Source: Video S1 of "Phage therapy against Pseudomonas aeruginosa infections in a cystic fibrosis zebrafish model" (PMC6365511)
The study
The authors inject cftr morpholinos into zebrafish embryos to make a cystic fibrosis (CF) model, infect embryos with Pseudomonas aeruginosa PAO1, and test phage cocktail and antibiotic treatments.

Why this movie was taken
It is part of characterising infection in the CF model, before any treatment. About 100 cfu of PAO1 carrying a GFP plasmid were injected into the hindbrain ventricle of a 24 hpf CF embryo; no phage is mentioned. Green is GFP in the bacteria; the embryo's tissue is not labelled. Single panel, live confocal imaging; the general imaging methods give a 10x objective and 300 µm z-stacks every 15 min. The printed clock is in seconds and reads 31500 s in the first frame and 55800 s in the last (about 8.75 to 15.5 h); whether zero is the injection is not stated. There is no scale bar, and no structures are labelled in the frames.

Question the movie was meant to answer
How are the bacteria distributed in a CF embryo after injection into the hindbrain ventricle, and does their amount or arrangement change over time?

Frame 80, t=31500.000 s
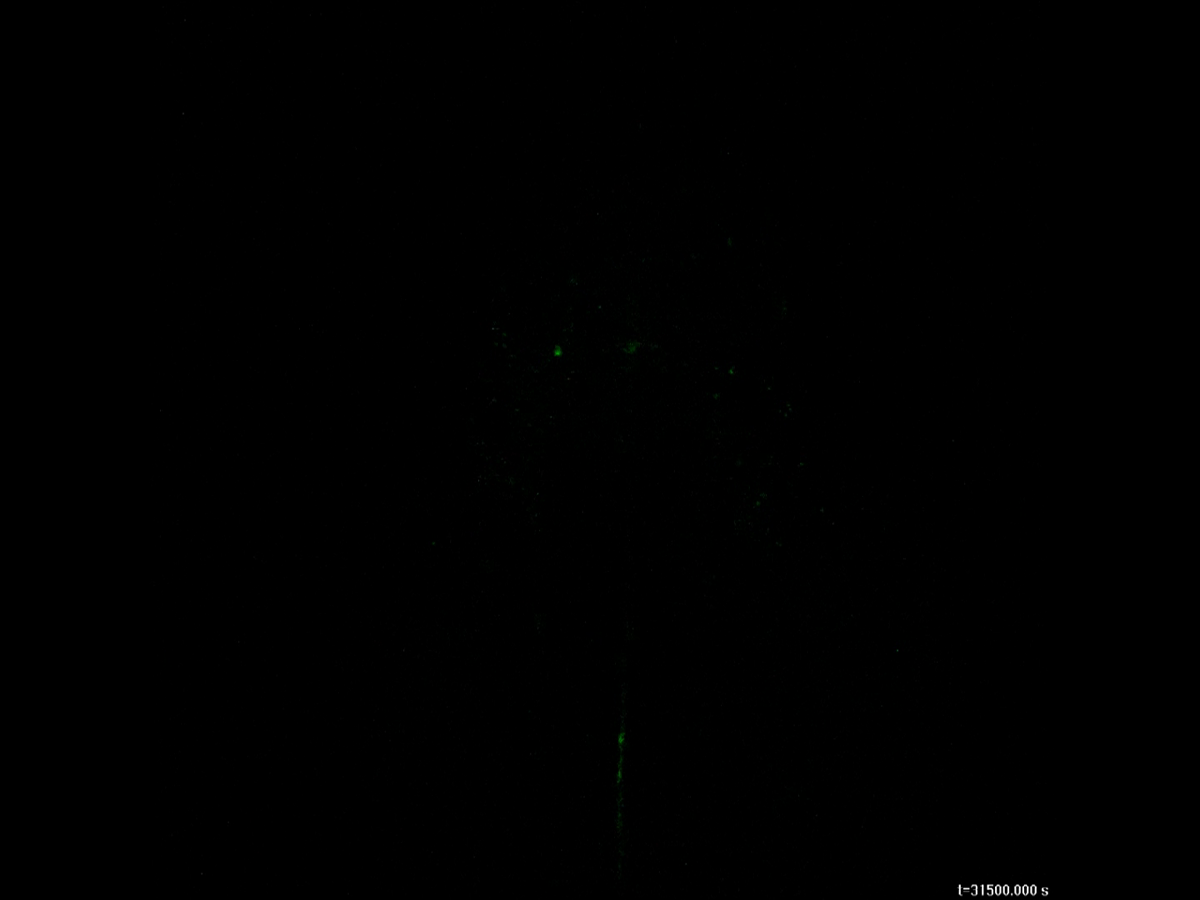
The system is an infection contest between *P. aeruginosa* PAO1 and the innate defences of a one-day-old zebrafish embryo lacking normal Cftr. The hindbrain ventricle is a fluid-filled brain cavity, continuous with the narrow central canal of the spinal cord. In other zebrafish work, macrophages enter it and engulf injected bacteria, with neutrophils joining; adaptive immunity has not yet developed. Cftr is an epithelial chloride and bicarbonate channel, and its loss has been linked elsewhere to altered phagocyte responses and poorer bacterial control. The movie asks whether the roughly 100 injected bacteria are contained, multiply or spread. Only bacteria carry GFP, so host cells and tissue borders go unseen.

At 8.75 h on the clock, the bacterial burden looks low and patchy. GFP forms one compact bright focus, a more diffuse patch beside it and a few weaker spots, probably in the head, while a thin, broken line runs away from them. That line's straightness suggests bacteria in a midline channel, perhaps the central canal, though a vessel or autofluorescent tissue could look similar. The compact focus could be a microcolony or bacteria packed inside a phagocyte; this frame cannot separate them. The faintest specks may be autofluorescence or noise rather than bacteria.

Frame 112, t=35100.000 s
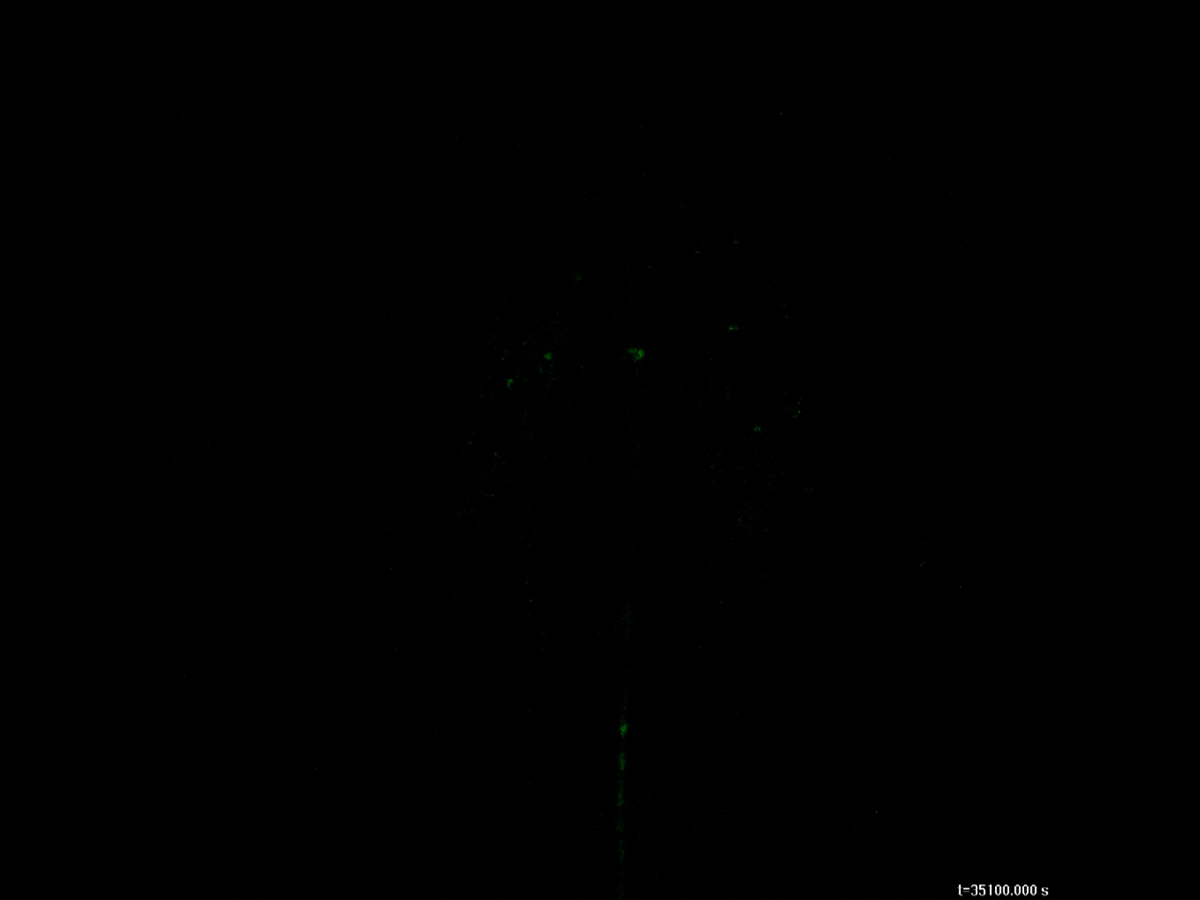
The bacteria in the head are being rearranged rather than visibly expanding, and phagocytes are probably carrying at least some of them. Over this hour the diffuse PAO1 patch draws together into a compact, granular cluster that changes outline at each time point, while the neighbouring focus first holds its brightness, then dims sharply in the last 15 min as another appears lateral to it. A small focus on the opposite side travels toward the front of the head by several times its own width, whereas the central cluster and the faint focus on the other side of the head hold their places and the trunk streak advances only slightly, so neither whole-embryo drift nor a shift of the head explains it.

Slow movement of coherent, lumpy packets fits bacteria inside crawling macrophages or neutrophils better than free swimmers, which would scatter within seconds. Loose aggregates moved by ventricular fluid remain possible, and 15-min sampling leaves some identities uncertain. PAO1 could divide within an hour, so the lack of net GFP gain, with total signal slightly lower than at the start, hints that killing or restraint offsets growth. Dimming alone does not prove killing, since bacteria may disperse or lose GFP signal.

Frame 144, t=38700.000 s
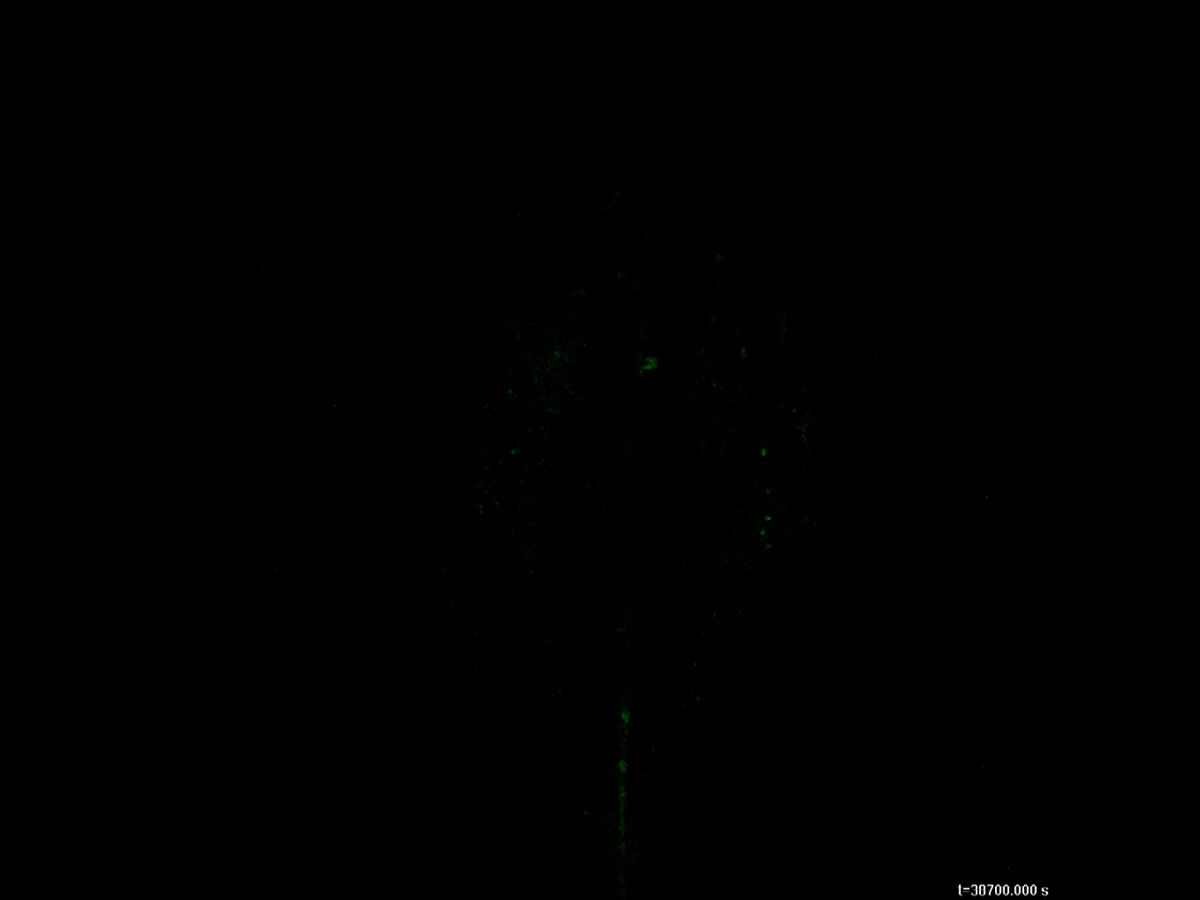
GFP now appears in more small foci along both sides of the head while the central PAO1 cluster persists, but this is not yet secure bacterial spread. Over the hour, a short row of foci builds up behind an existing one on one flank, and on the other a compact focus loosens into a faint granular haze. Phagocytes carrying bacteria outward could produce the row, as could local growth of bacteria that were previously too dim to see. The haze could be bacteria escaping a host cell or aggregate, or digestion inside one. However, signal along the head midline, on both flanks and in the trunk rises by a similar 1.5- to 1.8-fold, and so even a gain across regions suggests that tissue autofluorescence or imaging depth contributes.

The central cluster keeps changing outline without clearly enlarging, consistent with a moving phagocyte's cargo or a loose aggregate. This hour it shifts tailward and to one side together with several neighbouring foci, while the trunk beads stay put, so most of its displacement is probably the head itself shifting rather than crawling. The midline streak keeps its two beads, showing no clearance.

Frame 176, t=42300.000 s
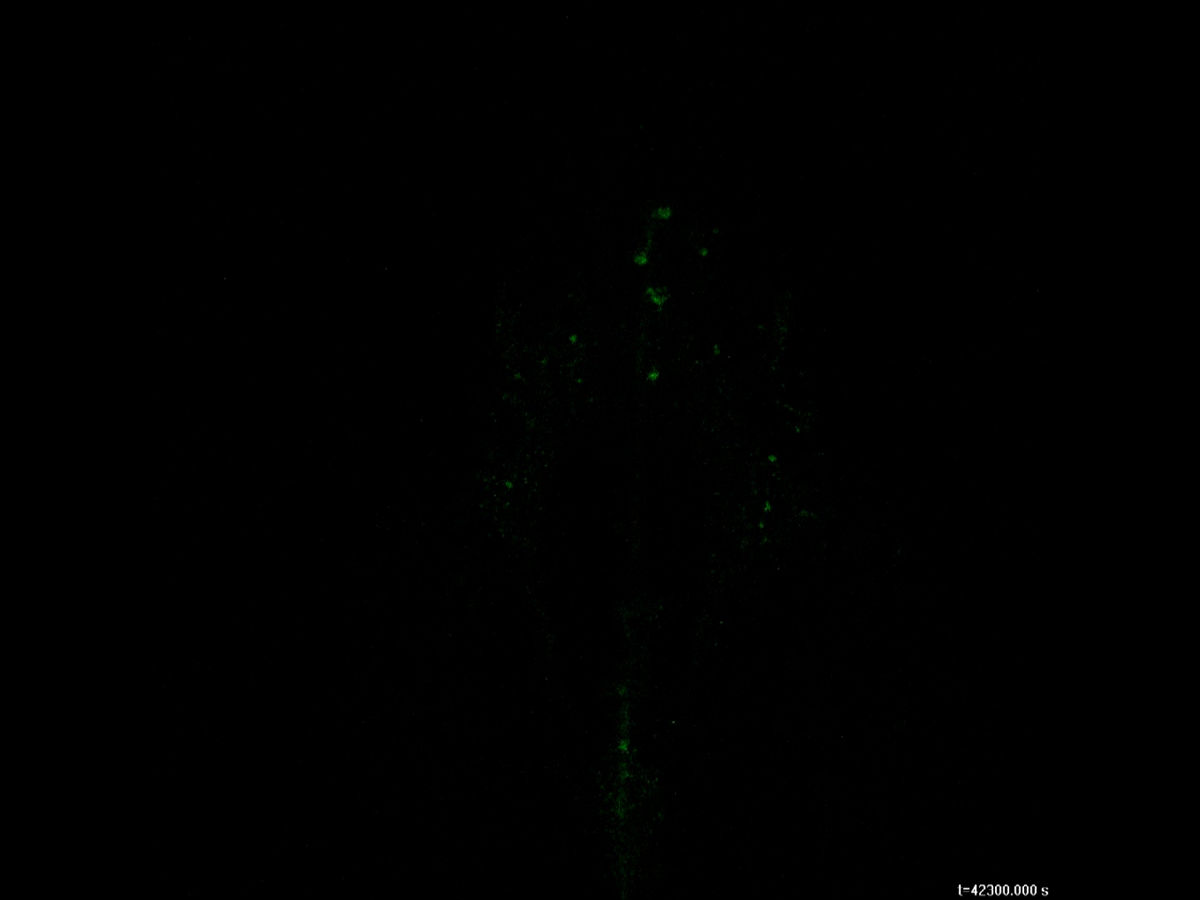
The infection is now gaining ground along the head midline, the first clear rise in visible PAO1 in this movie. One central cluster has become a chain of four foci: two brighten in front of it about halfway through the hour, and a faint spot behind it becomes compact and bright. Midline signal rises almost threefold, against 1.6- to 1.8-fold on the flanks and trunk, so a general brightening accounts for only part of it. The front foci do not arise from nothing: faint spots slightly to one side of the midline precede both, and the new bright foci then lie closer to the midline. Brightening severalfold within about 15 min is faster than division alone would explain, so packets of bacteria probably gathered, moved inward or came into view; a shift in imaging depth could contribute.

The central cluster advances by about four times its own width and loosens, while the flank foci hardly move. This cannot be head drift alone and favours carriage by a phagocyte, though ventricular fluid could also carry an aggregate. A lateral focus flares, then dims as it edges toward the midline. Faint grains now surround the trunk streak, perhaps bacteria leaving the channel, or tissue autofluorescence.

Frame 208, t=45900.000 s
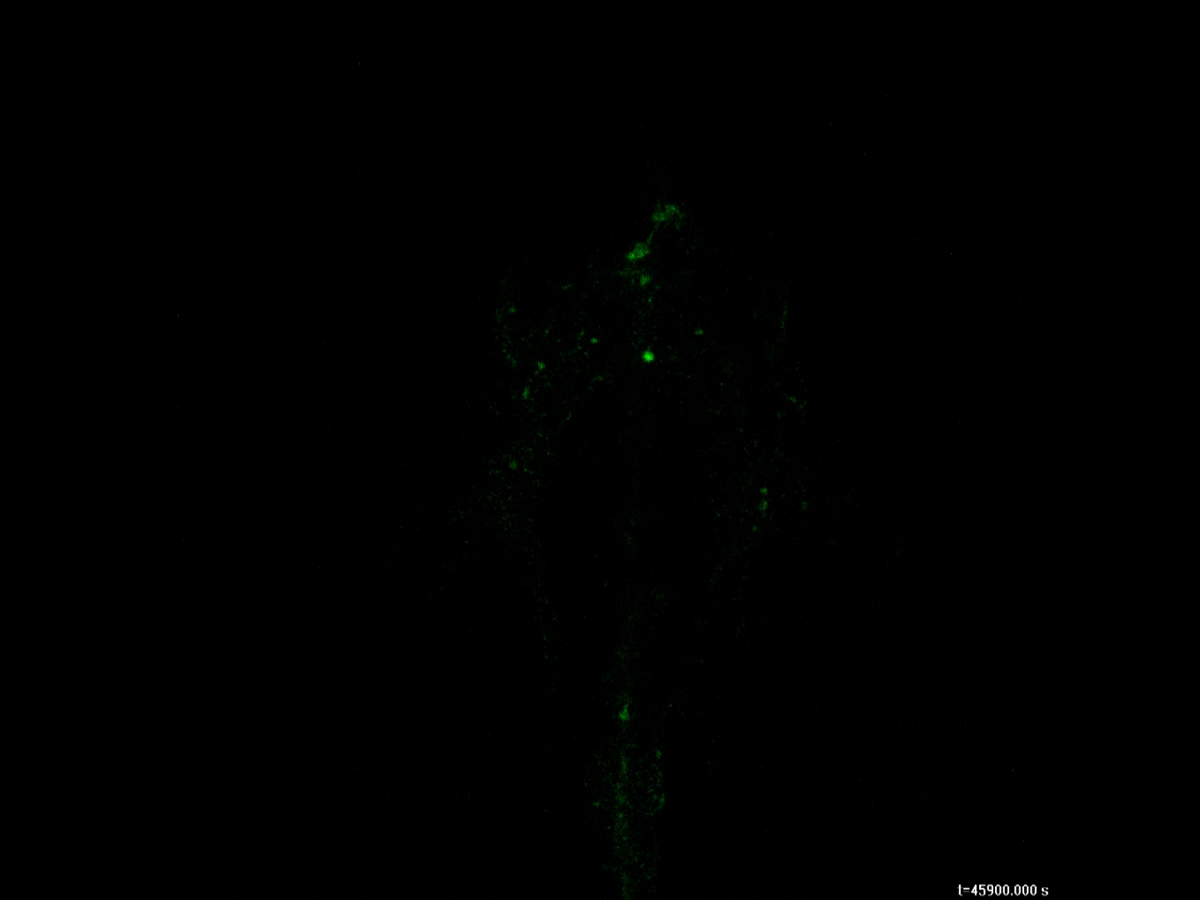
PAO1 is probably now multiplying at several midline sites, so host restraint looks to be slipping there. The rearmost midline focus brightens at each time point and rounds into a dense ball, while the two front foci enlarge into lumpy masses. Gradual gain at a coherent site fits a growing microcolony, or bacteria replicating inside a phagocyte, better than the previous hour's abrupt jump did; packing or a depth shift could still contribute. Some lateral foci fade meanwhile, so brighter imaging alone cannot explain the rise.

The front masses are joined by a diffuse band that sharpens into a thin strand, perhaps bacteria confined along a ventricular wall or narrow cleft. The irregular central cluster contracts and approaches them, consistent with phagocyte carriage or drifting fluid. The rear focus and trunk bead also shift headward, so part of this is embryo movement.

More specks appear on one flank and beside the trunk streak, but bacterial spread and autofluorescence remain indistinguishable there.

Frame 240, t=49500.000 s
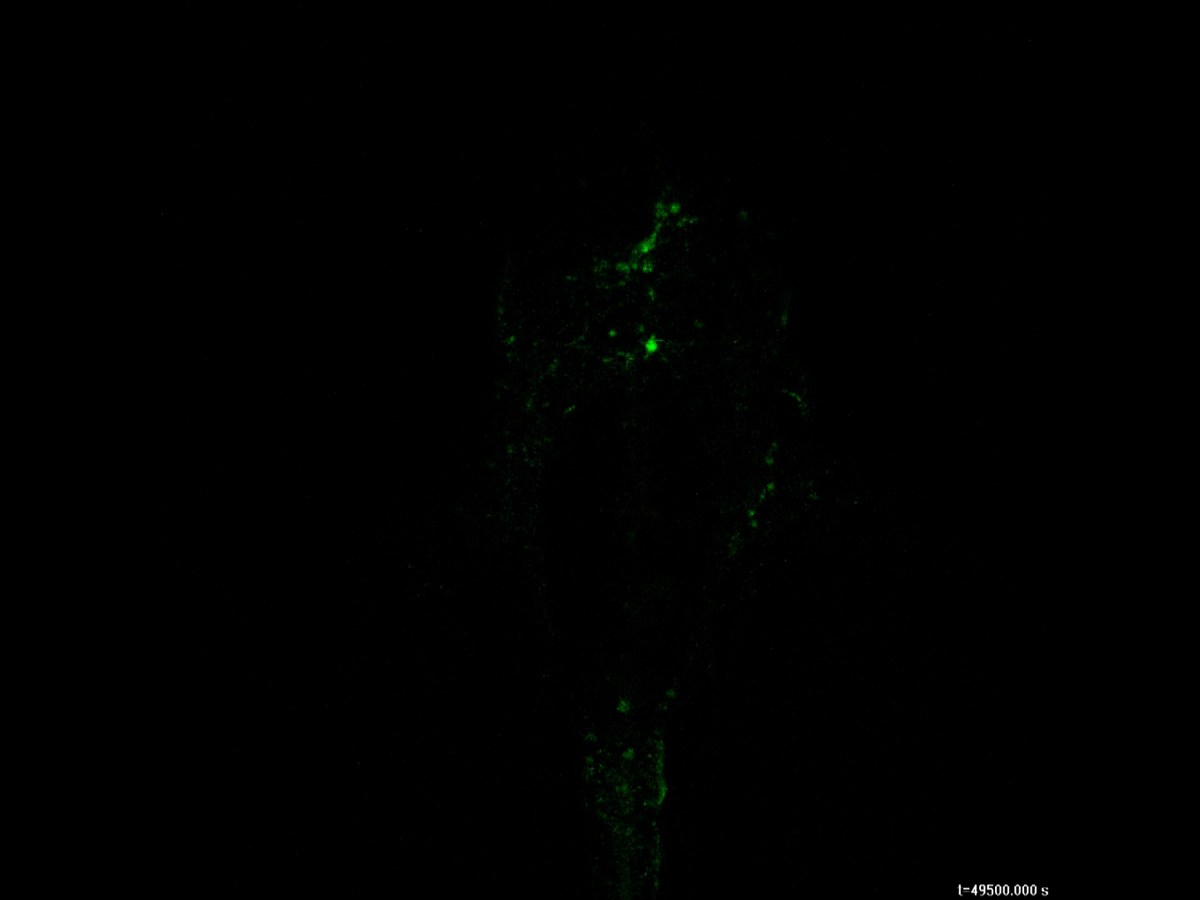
PAO1 is probably still multiplying at the head midline and is now occupying more of the surrounding tissue. The rear ball brightens and enlarges, mostly in the first half hour, then sprouts short, uneven arms. These could be bacteria spilling out of a microcolony, or the processes of a heavily infected macrophage. Faint grains appear beside it before the arms do, so outward spill cannot be the whole explanation.

At the front, the strand thickens into a bright band, supporting bacterial accumulation along a wall or cleft. Haze beside the central cluster resolves into several rounded, granular clumps, and the foremost mass also separates into such clumps. Their shape suggests bacteria-laden phagocytes, though small colonies remain possible. One compact lateral focus moves toward the midline relative to its neighbours, again fitting a crawling host cell.

In the trunk, the signal becomes broader speckle with a sharp lateral edge, weakening the earlier central-canal reading; tissue or pigment-cell autofluorescence may contribute.

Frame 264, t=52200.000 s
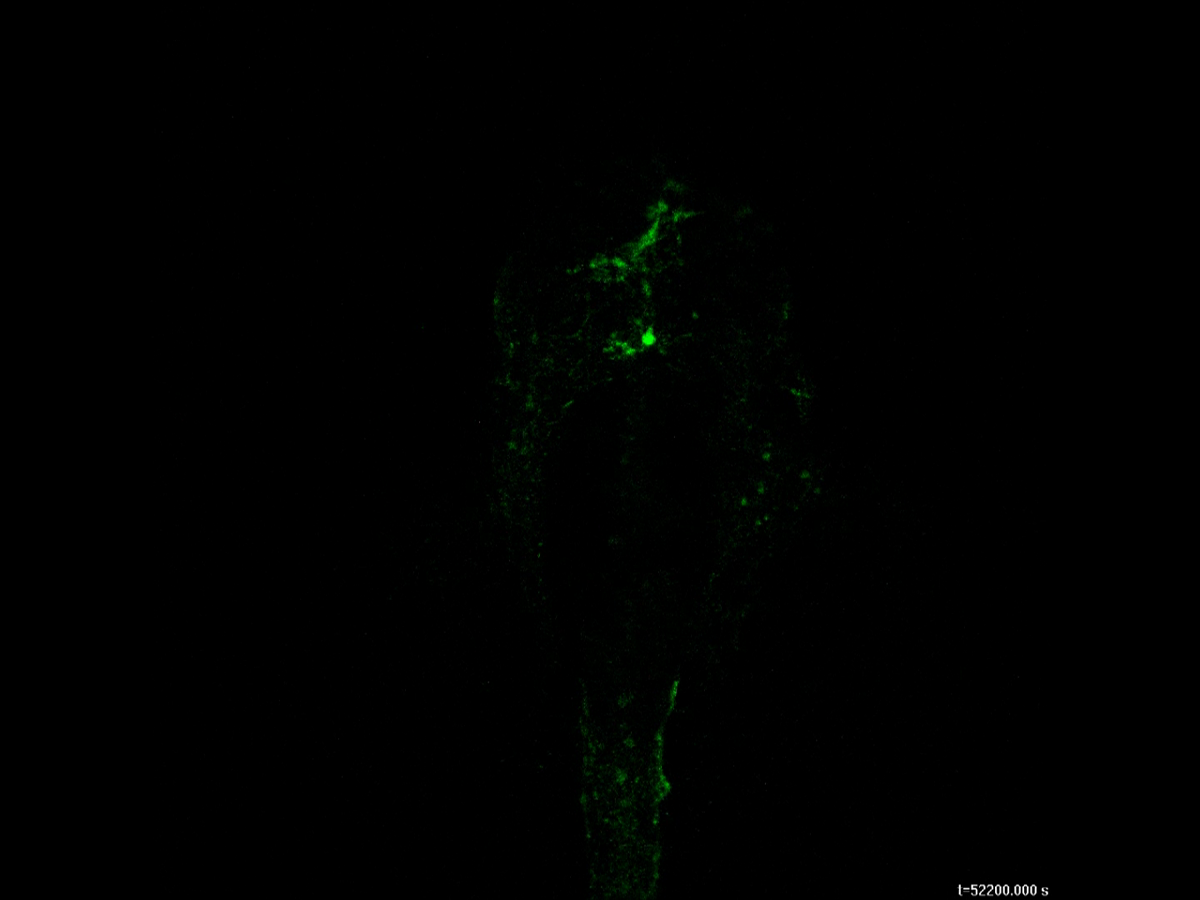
PAO1 is probably still gaining at the midline, while its packaging shifts from discrete clumps to more continuous deposits. The gain is only partly specific: signal rises about 1.65-fold along the head midline but also 1.4- to 1.6-fold on the flanks and trunk, so tissue autofluorescence or a depth change probably adds to it. The rear ball brightens and rounds up, losing most of its arms and keeping a forward nub; withdrawal this quick fits a host cell's processes better than bacteria spilling out, though reshaping of a colony is possible. The grains beside it thicken, mostly within the first 15 min, into a lumpy patch nearly touching it. The small lateral focus nearby fades, so its bacteria may have joined this patch, been killed or left view.

At the front, the rounded clumps lose their outlines and the band broadens. Infected phagocytes may be breaking down and releasing bacteria, or colonies may be merging along a ventricular wall; without a host marker, neither is shown.

Foci on one flank become more scattered, consistent with phagocyte movement. Trunk signal now lines both sides, further favouring surface or tissue autofluorescence over a single bacteria-filled central canal, although bacteria along the edges remain possible.

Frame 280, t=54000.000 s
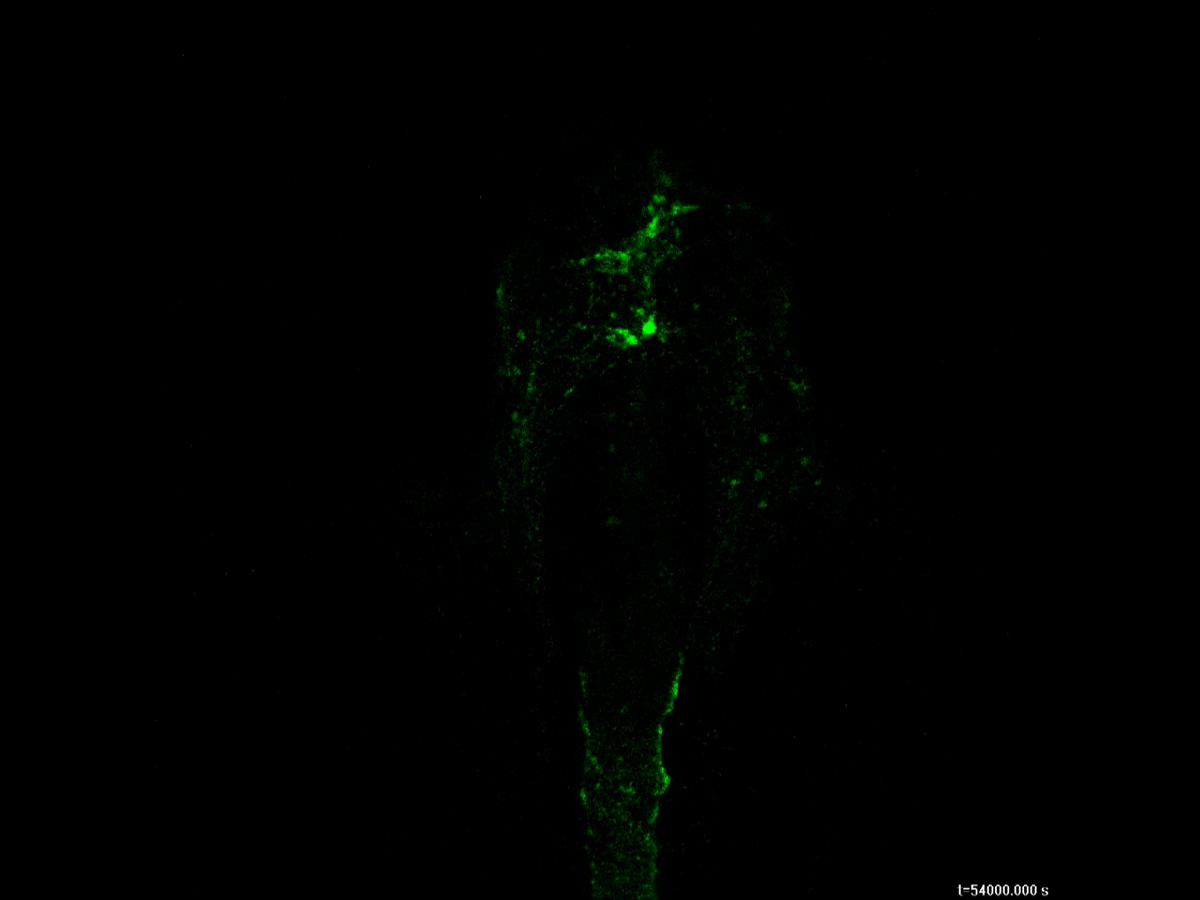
The deposit around the rear midline focus becomes more compact, probably through both growth and gathering of bacteria already there. The ragged patch beside the ball draws together within 15 min, then brightens most at the end nearest the ball. Condensation this fast fits an infected phagocyte contracting, or several clustering, better than division alone. The ball widens modestly, and small rounded foci stand out near it from mid-interval, perhaps bacteria-laden cells arriving or coming into view; one lies close to where the lateral focus faded, so that focus may only have dipped out of view.

At the front, the lateral cluster becomes a mesh around dark gaps, as if bacteria surround unlabelled host cells or are excluded from nuclei or vacuoles within them. The foremost mass again shows separate round clumps, so the previous note's shift toward continuous deposits, with possible phagocyte breakdown, was not general.

Throughout the half hour the flanks and trunk brighten by much the same proportion as the midline, about 1.35- to 1.45-fold, so the overall gain cannot be assigned to bacterial growth; autofluorescence or a depth change could supply much of it, and the local reshaping is the firmer evidence. The rear focus moves headward more than the trunk does, probably reflecting embryo growth or straightening.

